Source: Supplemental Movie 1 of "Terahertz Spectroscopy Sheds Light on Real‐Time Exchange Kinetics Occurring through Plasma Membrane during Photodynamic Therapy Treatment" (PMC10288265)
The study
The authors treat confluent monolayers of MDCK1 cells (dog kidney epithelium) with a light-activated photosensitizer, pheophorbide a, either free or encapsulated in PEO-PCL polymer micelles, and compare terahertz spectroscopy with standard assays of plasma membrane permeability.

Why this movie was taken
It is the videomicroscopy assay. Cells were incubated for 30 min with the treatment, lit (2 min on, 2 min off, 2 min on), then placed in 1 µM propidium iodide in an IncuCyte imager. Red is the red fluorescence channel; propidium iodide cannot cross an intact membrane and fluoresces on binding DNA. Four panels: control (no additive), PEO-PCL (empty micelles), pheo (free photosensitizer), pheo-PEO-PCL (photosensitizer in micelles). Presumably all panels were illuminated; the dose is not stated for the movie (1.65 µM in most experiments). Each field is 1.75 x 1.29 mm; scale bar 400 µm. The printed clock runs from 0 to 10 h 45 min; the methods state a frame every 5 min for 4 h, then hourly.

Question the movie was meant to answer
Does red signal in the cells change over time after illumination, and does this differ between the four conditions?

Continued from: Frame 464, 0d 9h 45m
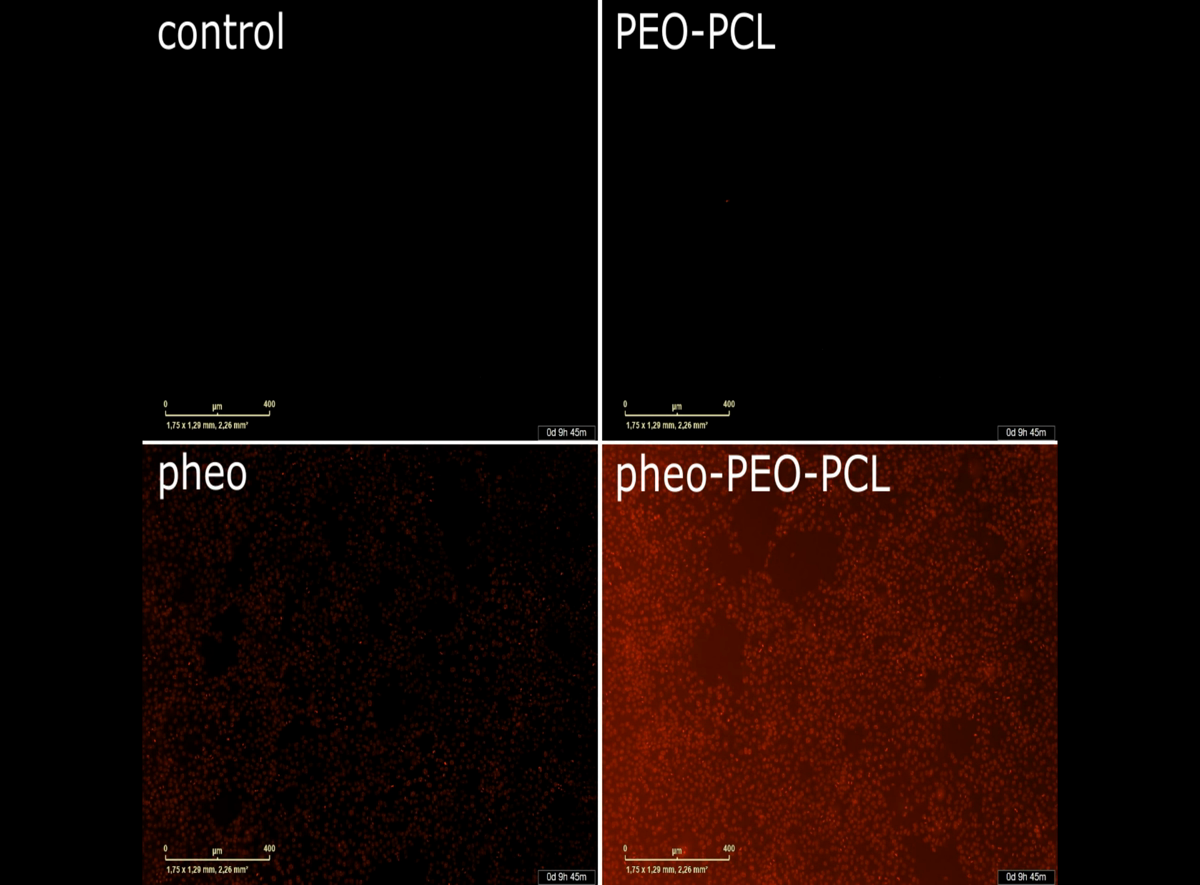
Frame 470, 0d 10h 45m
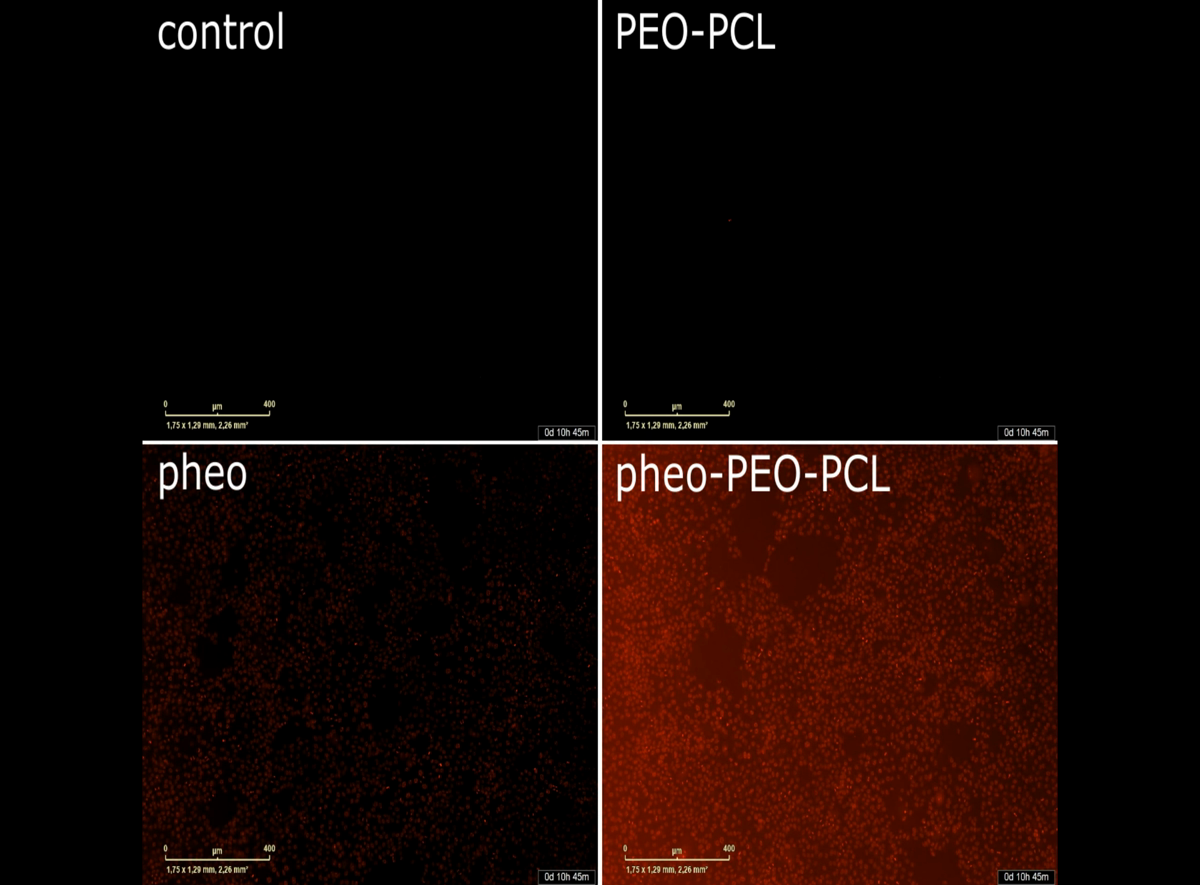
The photosensitized monolayers end in the state they reached several hours ago: over this last hour no new group of cells loses its barrier. In pheo-PEO-PCL, the permeabilised cells stay attached around the same dark areas and lone nucleus, and their propidium iodide-labelled nuclei neither dim nor disappear. Free pheophorbide ends with about 95% as many labelled nuclei in an equal area, dimmer but spread over the whole sheet around its own dark areas. The lasting difference is therefore chiefly in brightness and in how quickly cells failed, which supports a delayed injury over one confined to fewer cells. Better photosensitizer delivery by micelles is a likely cause of the earlier failure, although uptake is not measured here and unlabelled survivors cannot be counted.

The main labelled object with empty micelles moves about 55 µm, and the faint second object, now barely visible, moves by a similar amount in broadly the same direction, so repositioning explains most of it. Control and empty-micelle sheets otherwise show no dye entry, so, if all were lit, membrane failure required the photosensitizer.

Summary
MDCK cells exclude propidium iodide until their plasma membrane fails, after which the dye labels their nucleic acids. Pheophorbide a is known to make singlet oxygen when lit, which oxidises membrane lipids. Here that brief injury probably led to slower secondary failure, since almost no cells were labelled at 0 min.

In pheo-PEO-PCL, leaky groups appeared by 15 to 25 min and formed a network by 1 h 10 min. Half of the cells that eventually labelled had done so by about 1 h 15 min and 90% by about 3 h 25 min; few were added after 5 h. Early nuclei took tens of minutes to reach full brightness. The dead cells stayed attached, around persistent dark areas, to 10 h 45 min.

Free pheophorbide cells failed later, with half labelled by roughly 1 h 50 min and 90% by about 4 h, but they caught up: labelled nuclei in an equal area were about a quarter of the micelle count at 25 min, three quarters at 1 h 50 min and 95% at the end. Their nuclei stayed dimmer. Control cells stayed unlabelled. Empty micelles showed one object that filled with dye in the first 25 min and one much fainter from about 1 h 30 min. Their later jumps were nearly identical, so they reflect repositioning of the well.

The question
Yes: propidium iodide signal rises after illumination, and the conditions differ. The movie answers this clearly for photosensitizer versus none: both pheophorbide sheets end with well over a thousand labelled nuclei, while control and empty micelles contain essentially none. Micelles clearly act earlier, by roughly half an hour at the midpoint. The final number of leaky cells is nearly the same, so the lasting difference in overall signal comes mostly from haze and nuclear brightness.

It answers only partly how many cells finally die. Unlabelled cells are invisible, one field represents each condition, and the near-black background without micelles may hide the dimmest nuclei. Both pheophorbide wells brighten abruptly together at 2 h 40 min, an imaging step that complicates brightness comparisons. Without unlit pheophorbide controls, the need for light is not tested here.

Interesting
1. Neighbouring cells leak together. At 25 min the median distance between nearest labelled nuclei is about 26 µm with micelles, against 46 µm expected by chance, and 43 against 79 µm with free pheophorbide; new groups also arise separately. Neighbours may share photosensitizer load or pass damage on, as gap junctions do after single-cell photodynamic injury in cancer cells (PMC4496347). Clustering is well supported, its cause is not. Map pheophorbide before lighting, then illuminate single cells and watch their neighbours, with and without a gap-junction blocker.

2. Free pheophorbide nearly catches up. In tumour cell lines, free pheophorbide is taken up poorly and has little phototoxicity compared with micelles (PMC7072360), so near-complete labelling here is unexpected. Perhaps the dose exceeds what most cells tolerate by either route, and delivery sets only the delay. Confidence in the catch-up is good, in the cause low. Repeat over a range of doses with a total nuclear stain, and add detergent at the end to learn whether the dim nuclei are fully stained.

3. In pheo-PEO-PCL, haze inside the dark areas falls by more than half in the first 45 min, then rises about fourfold to 10 h 45 min, reducing nuclear contrast without dimming the nuclei. The fall could be bleaching or loss of pheophorbide. The rise could be nucleic acids or photosensitizer released by dead cells, partly exaggerated by imaging steps. Confidence in the rise is fair, in its source low. Image without propidium iodide, add DNase/RNase, and use phase contrast to establish whether the dark areas lack cells.

